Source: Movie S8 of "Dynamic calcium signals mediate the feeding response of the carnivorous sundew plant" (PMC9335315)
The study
The authors made transgenic sundew plants expressing the calcium sensor GCaMP3 (brighter when cytoplasmic calcium rises) and filmed leaves given live flies, touch or chemicals, to examine calcium during feeding. The leaves carry hairs called tentacles, most with a glandular head that secretes sticky mucilage. The reporter plants have some growth defects.

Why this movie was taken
It is the example of a chemical stimulus. A 2 µL drop of 5x Murashige and Skoog (MS) salt solution was put on a small area of a leaf; treated plants were followed for up to 3 h. Single view, fluorescence dissecting microscope, GCaMP3 intensity in false colour (no colour key; apparently dark blue is low and green is higher). The frames do not mark which leaf or area received the drop. Printed clock in min:s, 39:22 to 40:16, probably counted from salt addition; 41 frames, about 1.35 s apart if evenly spaced. Scale bar 500 µm.

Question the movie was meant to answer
Does the calcium signal in the plant change during this period after salt treatment, and if so, where and when?

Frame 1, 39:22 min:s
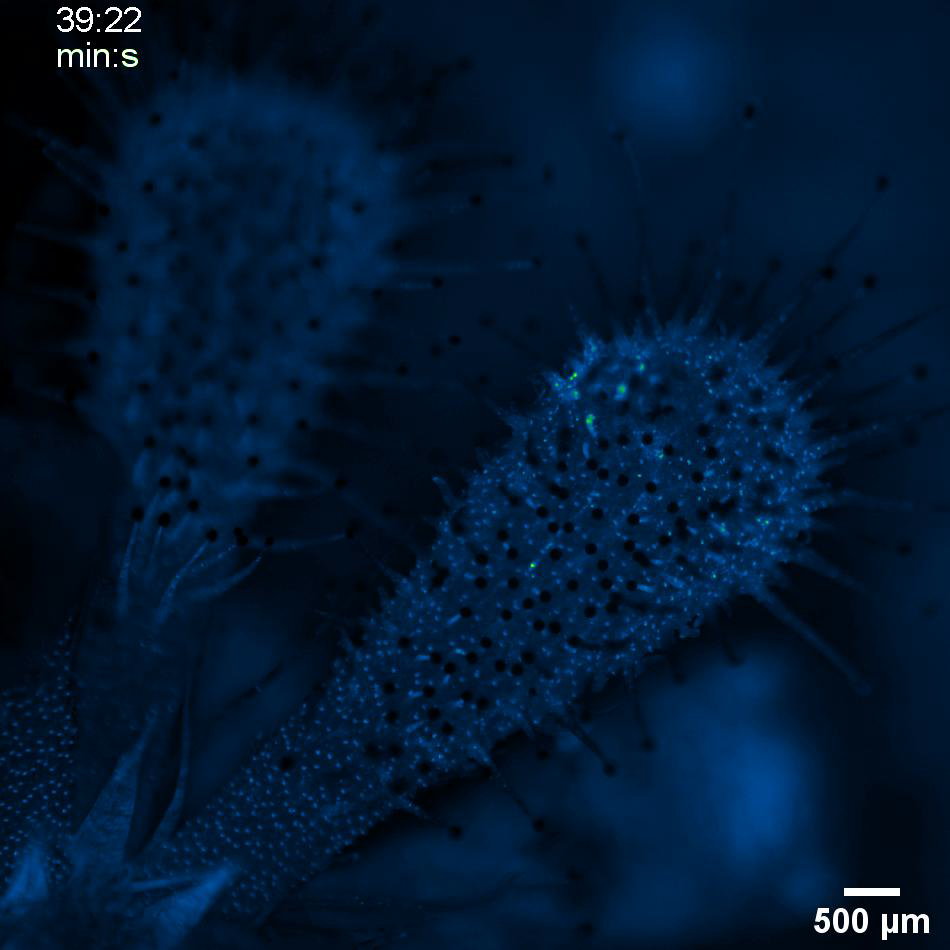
This plant traps insects with its leaves: each paddle-shaped blade bears stalked tentacles whose glandular heads secrete mucilage, and later digestive enzymes, and absorb nutrients. In sundews generally, struggling prey triggers electrical signals in the tentacles, while chemicals from prey, including ammonium, sustain bending and digestion. Cytoplasmic calcium is a candidate link between such stimuli and the leaf's response. The MS drop supplies ammonium, nitrate and other ions without a moving insect, although a 5x solution is also an osmotic stress.

About 39 minutes after probable salt addition, the plant shows no widespread calcium elevation. GCaMP3 is low across both blades, and the further leaf's smooth, dim signal partly reflects poor focus, so its calcium cannot be ranked against its neighbour's. In the sharper leaf, small points dot the blade and petiole, probably small surface glands or hairs with a higher resting signal. A few brighter spots cluster near one side of the tip; these could be locally active cells, or stable differences in reporter level or autofluorescence. The tentacle heads look dark, probably because pigment masks the reporter, so they say little about calcium there. Many marginal tentacles still extend outward, so this leaf has not closed. The drop's location cannot be established.

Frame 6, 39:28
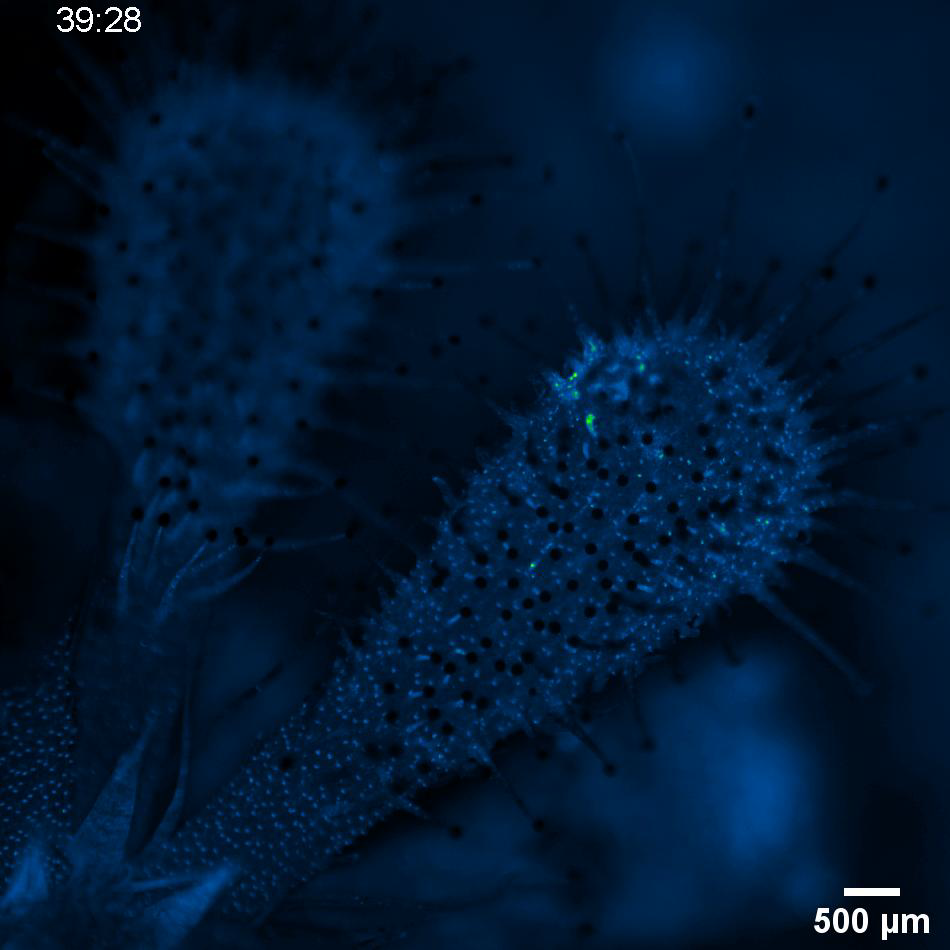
Cells near one side of the sharper leaf's tip are slowly raising their calcium together, while the rest of the plant stays quiet. GCaMP3 climbs a little across most of a zone nearly a millimetre wide, and most clearly in a short, elongated structure, possibly a tentacle stalk or hair. One small patch in this zone does the opposite: it starts as one of the brightest spots and loses roughly half its signal in about six seconds. Nothing there visibly moves and the mid-blade holds steady, so local calcium entry and clearance fit better than a focus or illumination change. This weakens the earlier idea that these spots are all stable reporter or autofluorescence differences, although other bright points, including an isolated one mid-blade, do hold steady.

In the rising cells, entry or release from stores probably slightly outpaces the pumps; in the fading patch, pumps are probably clearing an earlier local event. No front spreads into the blade or toward the petiole, and the marginal tentacles do not bend. Salt exposure could drive this slow rise, but spontaneous activity cannot be excluded.

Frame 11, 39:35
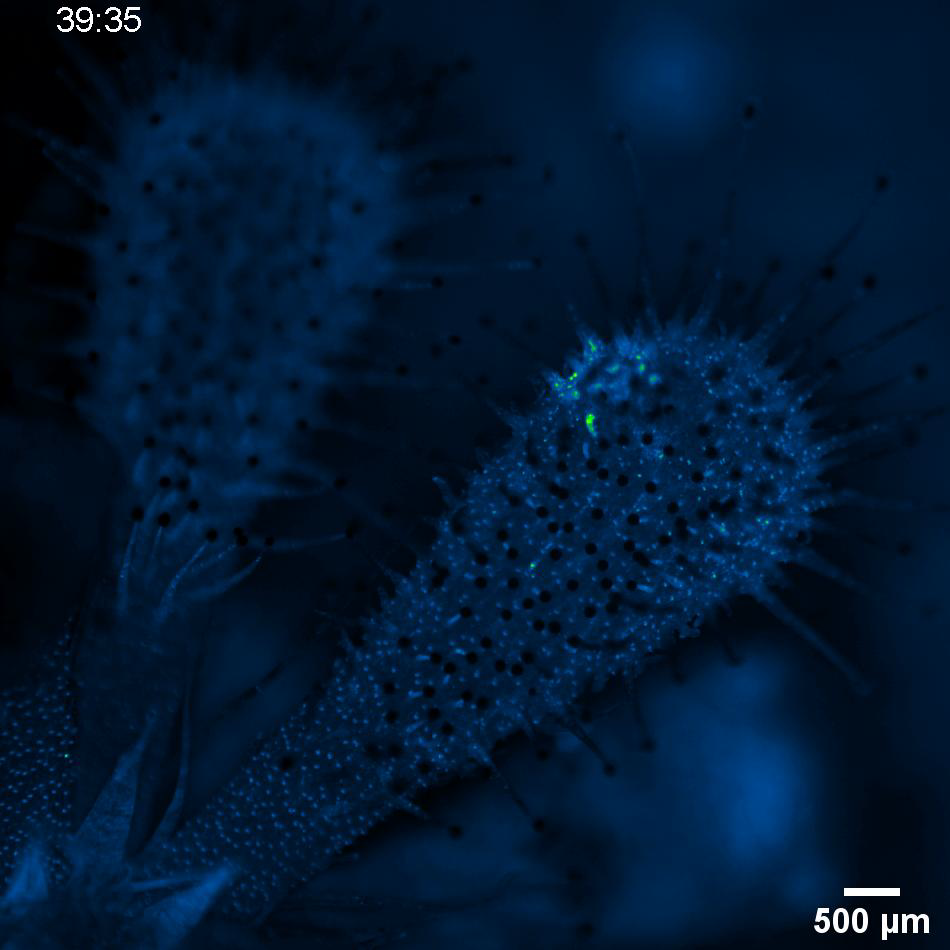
The patches of blade tissue beside the sharper leaf's tip go on raising their calcium together. GCaMP3 climbs across a zone nearly a millimetre wide at about the same slow pace as in the first seconds, and the elongated structure within it keeps brightening too; only the small patch that faded earlier stays down. The tentacles there do not move, and the mid-blade spot stays steady, so a focus or illumination change is unlikely. A steady climb shared by most of the zone looks more like a sustained local stimulus than like unrelated flickers.

Calcium entry through plasma-membrane channels or release from stores is probably outpacing the pumps in these cells. A shared stimulus, or a signal passing through plasmodesmata, could coordinate them, and the frames cannot separate the two. The tissue here looks smoother, with fewer sharp points than elsewhere, perhaps because it lies under residual liquid; if so, this could be the salt-treated area, but that is a guess. The rise stays local: most of the blade, the petiole and the further leaf remain low.

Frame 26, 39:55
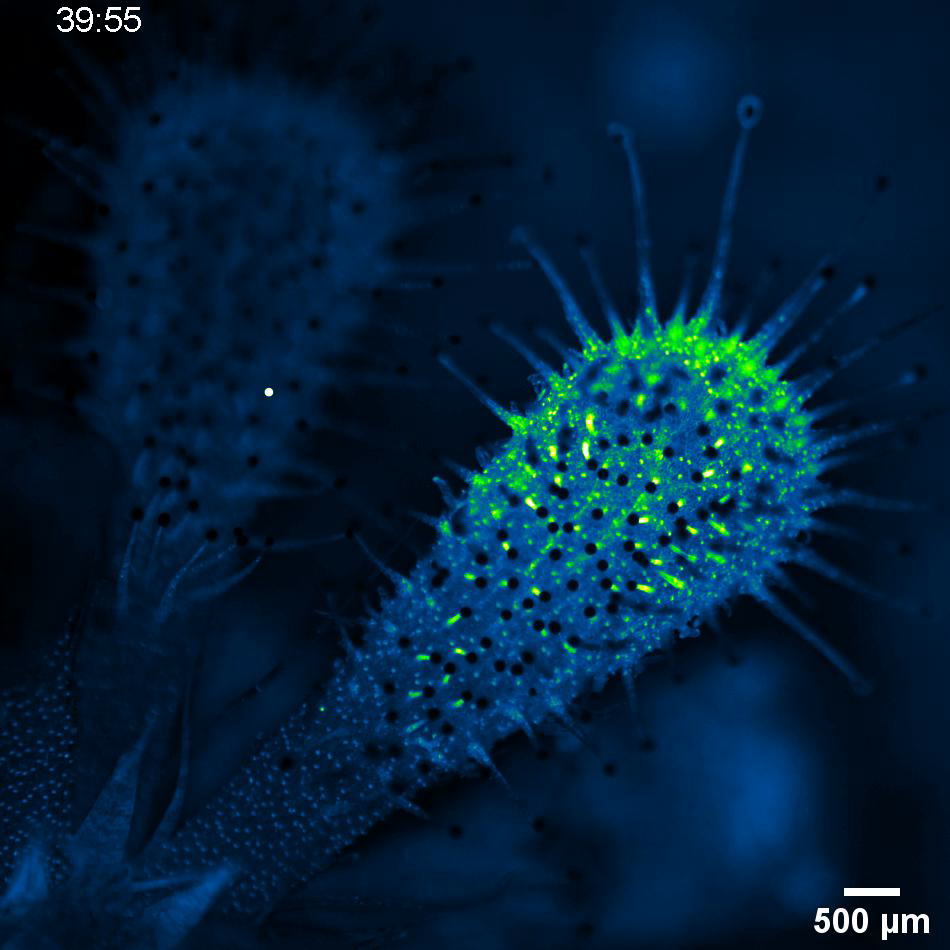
Calcium has risen across almost the whole blade of the sharper leaf, turning a slow local event into an organ-wide one within two to three seconds. Until 39:53 GCaMP3 kept creeping up in the tip cluster alone. At 39:54 cells in and around it rise abruptly, including a second elongated structure that had stayed steady until then and the bases of nearby marginal tentacles. At 39:55 the signal is high along the tip margin and in scattered cells and short tentacle stalks down the blade, weakening toward the base and the flank opposite the cluster. The leading edge therefore runs about 3 mm between two frames, roughly 2 mm per second. That is far faster than diffusion of ions or salt allows, so a relayed signal is likely, perhaps electrical excitation opening calcium channels.

The abrupt start after at least half a minute of slow climb suggests that the cluster crossed a threshold and triggered the wave, though the frames show only the sequence. Marginal tentacle stalks brighten from their bases outward without visibly bending. Most of the petiole and the further leaf stay low, so this is not an illumination change. Salt as the trigger remains unproven.

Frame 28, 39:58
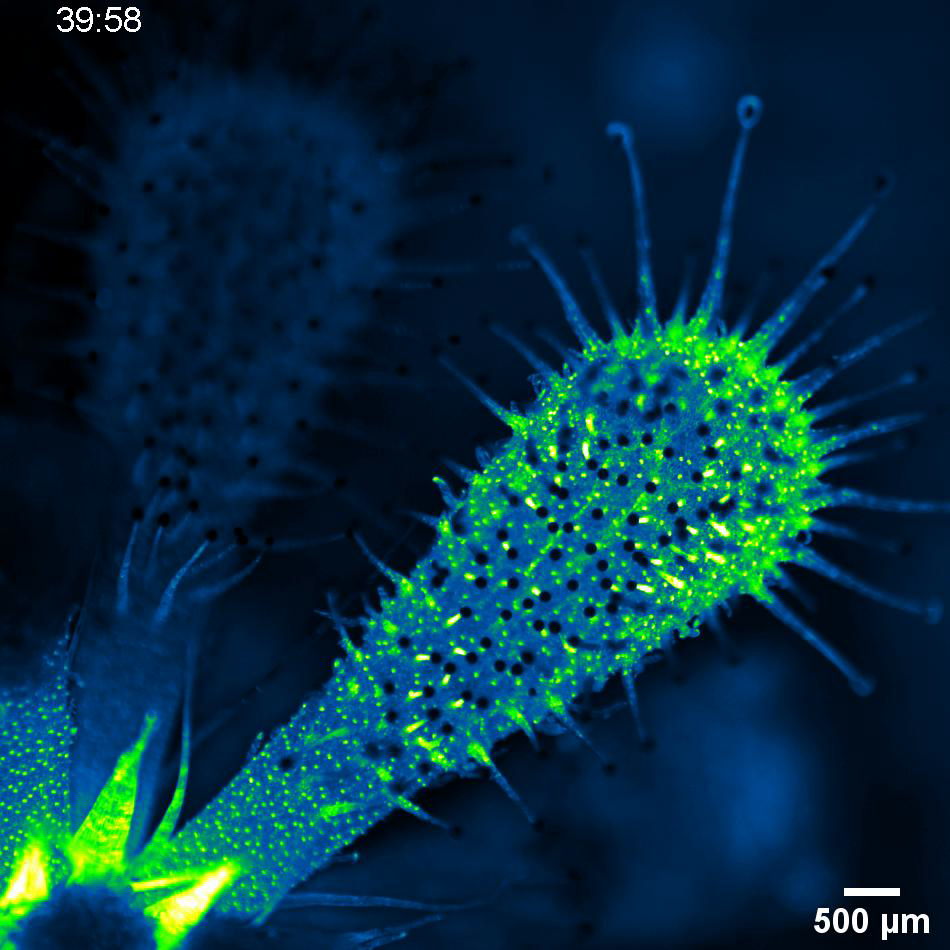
The calcium signal leaves its leaf and reaches the rest of the plant. GCaMP3 rises along the whole petiole by 39:57, together with one pointed structure at its base, probably a stipule. By 39:58 the other pointed structures around the rosette centre are high, and so is a third leaf's petiole, brightest near its base. That order, blade to petiole to centre to neighbour, fits inward travel followed by outward spread. The petiole's roughly 2 mm filled within about 1.4 seconds, so the signal keeps at least the pace it had in the blade. The further leaf's petiole has also lit by 39:58, strongest next to the rosette centre and fading toward the blade, where the lowest tentacle stalks have barely begun to rise.

A self-renewing electrical wave is probably crossing the stem, perhaps through vascular tissue, opening calcium channels as it passes; a pressure wave or bulk flow of a chemical messenger remains possible. In the first leaf, the flank opposite the early cluster fills late, supporting spread from that cluster, while the cluster itself has already stopped rising. In long marginal tentacles the signal climbs from stalk base toward head, so they receive it from the blade. In sundew tentacles stimulated directly, action potentials instead run from below the head to the base [PMC10181276]. No tentacle visibly bends.

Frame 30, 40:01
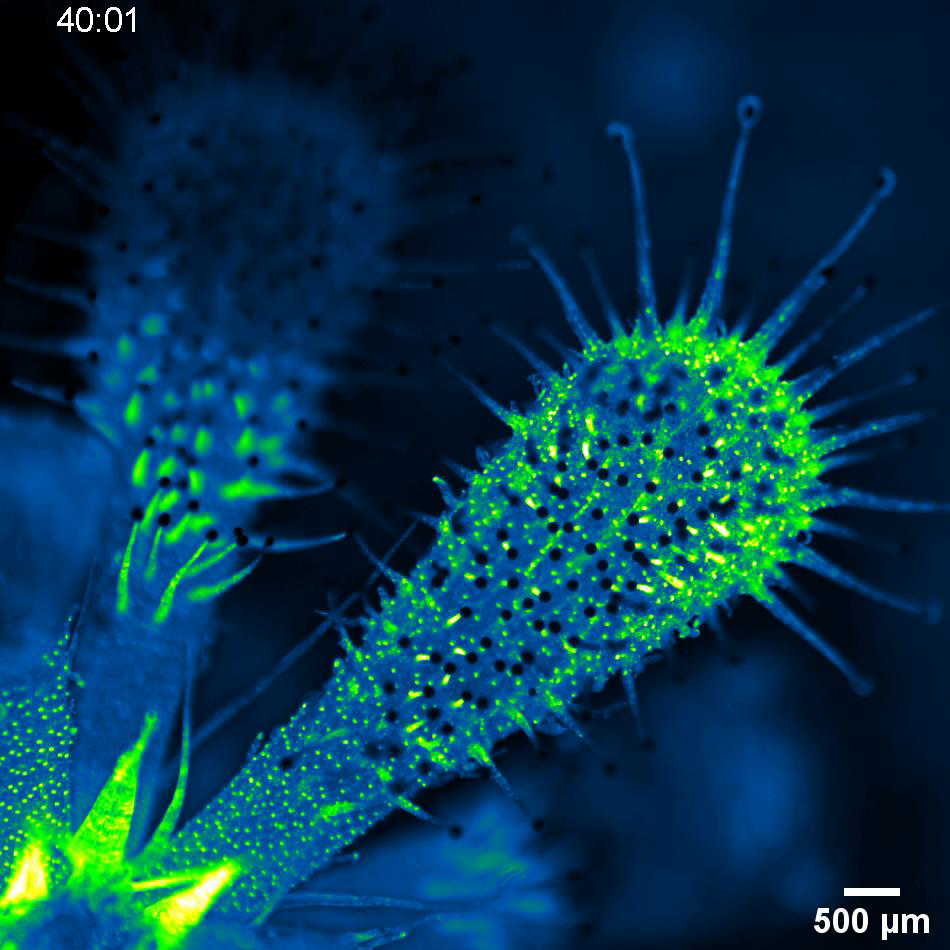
The calcium signal now climbs into the further leaf from its base, the reverse of its tip-to-base course in the first leaf. GCaMP3 fills that leaf's petiole and basal tentacle stalks by 39:59, then stalks up to about mid-blade by 40:01, while the distal half stays low. The leading edge advances about 2 mm from 39:58 to 39:59 but only about 1.1 mm in the next step, so it slows from roughly 1.5 to 0.8 mm per second as it enters the blade. Crossing from vascular tissue into the blade and its tentacles may slow the wave.

Other leaves join: a blurred one beside the further leaf by 39:59, and one beneath the first leaf most clearly by 40:01, as the rosette centre also brightens. The first leaf stays high, so its cells have not yet cleared their calcium. This sequence supports relay through the shared stem rather than salt reaching each leaf, and fits electrical excitation, though voltage was not measured. No tentacle visibly bends, so the calcium rise precedes any movement or does not itself suffice for it.

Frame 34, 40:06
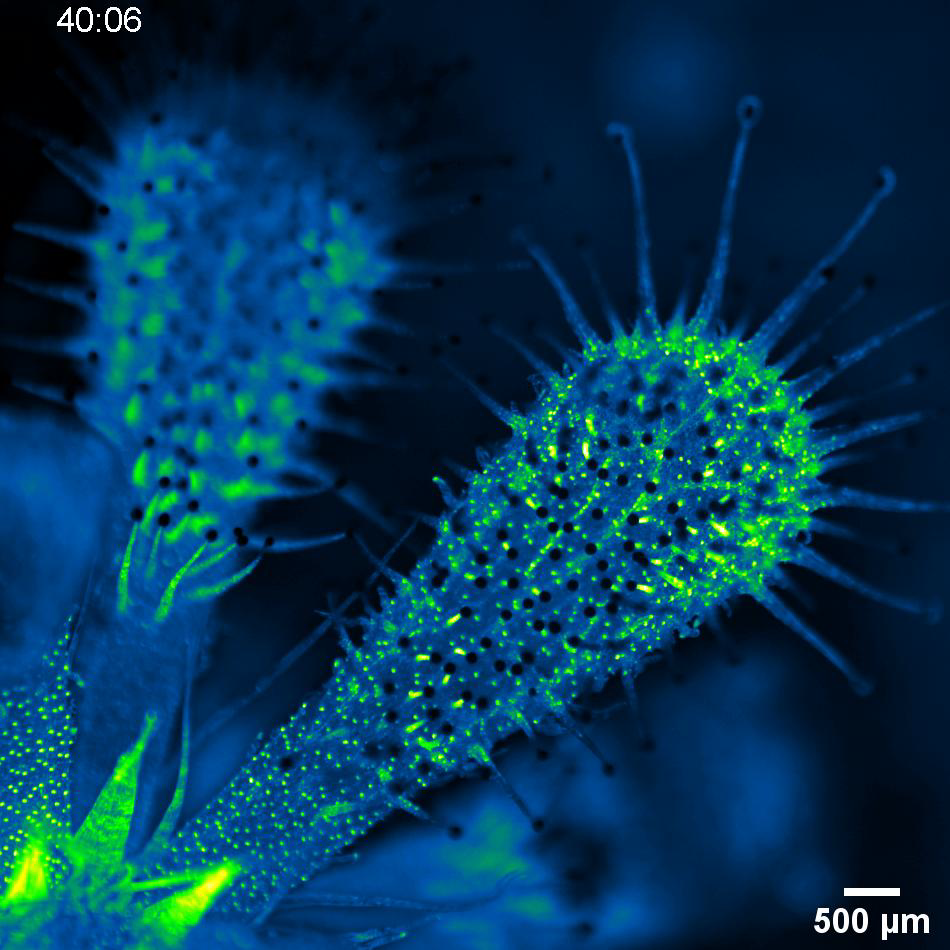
The calcium wave crosses the distal half of the further leaf while the first leaf begins to recover. In the further leaf, GCaMP3 rises first along one flank by 40:02, and by 40:03 it is entering the tip region on that leading side and the opposite flank. By 40:06 the lagging side of the tip is rising as well, and only the outermost tip stays near rest. The leading edge covers roughly 0.8 mm in the step to 40:02 but only 0.2–0.35 mm in each later step, so the wave slows to about 0.2 mm per second toward the tip. Branching veins or less excitable tissue could explain both the slowing and the uneven flanks. That this blade lights up in sequence shows its earlier dimness was partly real low calcium, not just poor focus.

The first leaf, from tip margin to petiole, and the probable stipules at the rosette centre fade, likely as pumps return calcium to stores and the cell wall. The outer part of the leaf beneath still brightens, as does the further leaf's tip, so plant-wide bleaching or dimming cannot explain the decline. No tentacle visibly bends.

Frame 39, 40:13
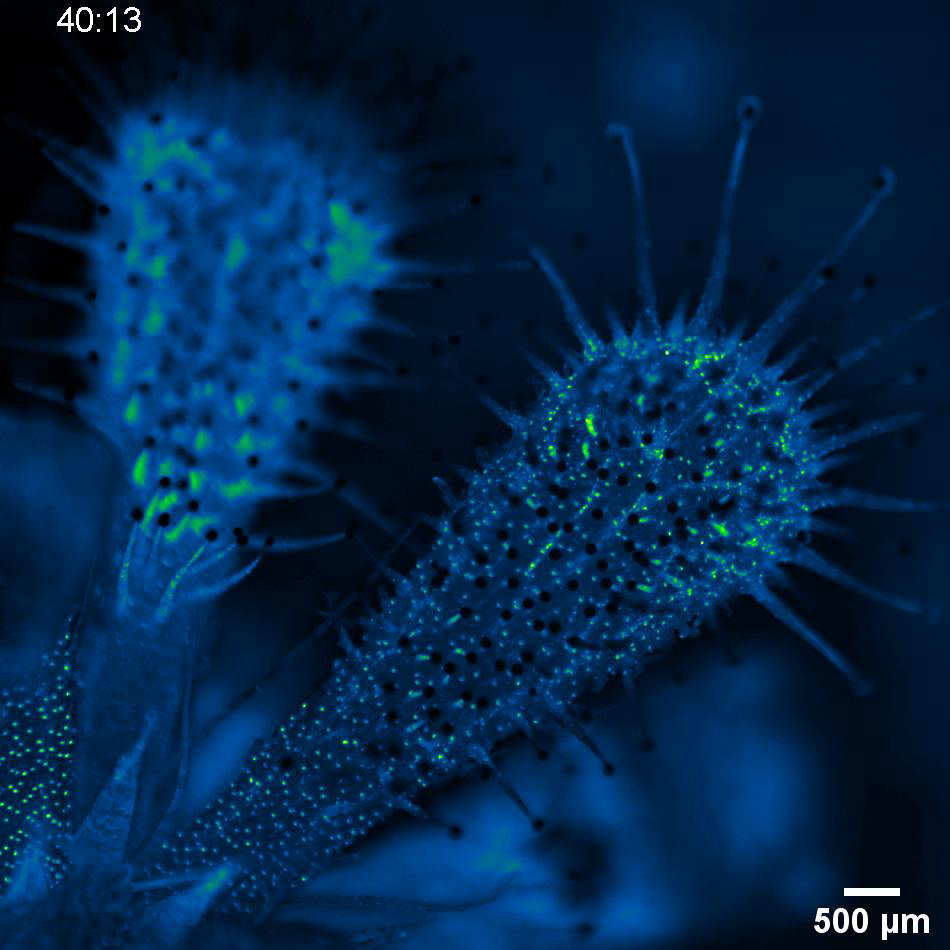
The plant now clears its calcium leaf by leaf, in the order in which the leaves were excited. GCaMP3 falls across the first leaf, the rosette centre and the leaf beneath; the probable stipules drop from very bright to near baseline within about seven seconds, roughly 15 seconds after rising. Calcium pumps and exchangers are probably outpacing an influx that has largely stopped, as expected if the excitation was a brief pulse; the reporter's own unbinding could slow the apparent fall.

Within the first leaf, recovery does not simply retrace the wave. Most of the blade and petiole lose half their signal at nearly the same time, around 40:07–40:09, with the distal margin keeping slightly more than the base. The cluster near the tip, where the wave began, has dropped below its level just before the wave. The further leaf is only starting to recover: its tip brightens until about 40:09–40:10, so the slowing wave does cross this blade, and by 40:13 its petiole keeps roughly half of its rise and its distal part about four fifths. Its outermost tip rises only weakly, and blur means this could be glow from neighbouring cells. Late brightening there while the first leaf fades argues against general bleaching. Through the whole transient, no tentacle visibly bends.

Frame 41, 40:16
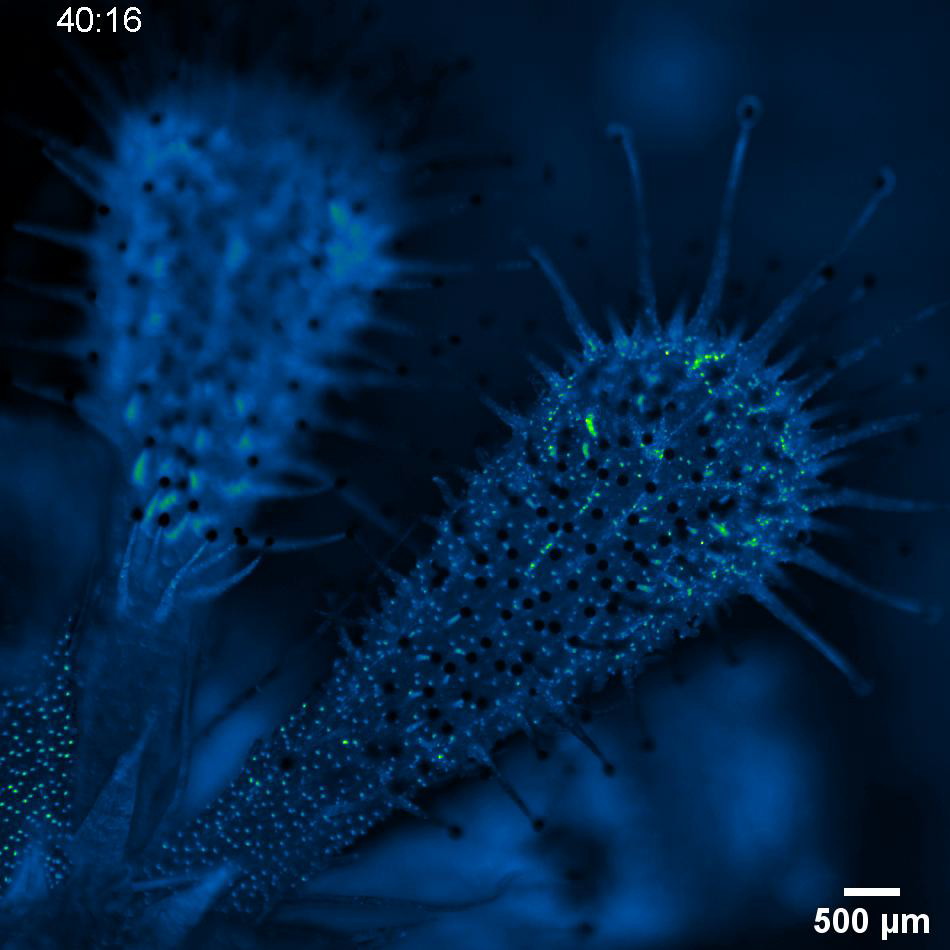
The first leaf and the rosette centre are close to resting calcium, but the leaves reached later are still clearing. The first leaf keeps only about a tenth of its rise over most of the blade, and the probable stipules almost none. The further leaf is dimming everywhere since 40:13, including both flanks, yet it still holds about a quarter to a third of its rise in the petiole and more than half near the tip. Clearance within this leaf therefore broadly follows arrival, base before tip. Some tentacle stalks at its blade base remain its brightest points only because they rose higher, perhaps with more calcium entry or more reporter. Its outermost tip, which rose weakly, is fading as well.

The leaf beneath also stays partly raised. The first leaf keeps scattered bright points distally, either slow recovery or a high resting signal, but most of the tip cluster is now well below the level it had built up before the wave.

The plant thus produced one transient: a slow local rise of at least 30 seconds, then about 20 seconds of multi-leaf spread and recovery, not quite finished in the later leaves. No tentacle visibly bends. An electrical relay remains likely, but neither it nor salt as the trigger is proven.

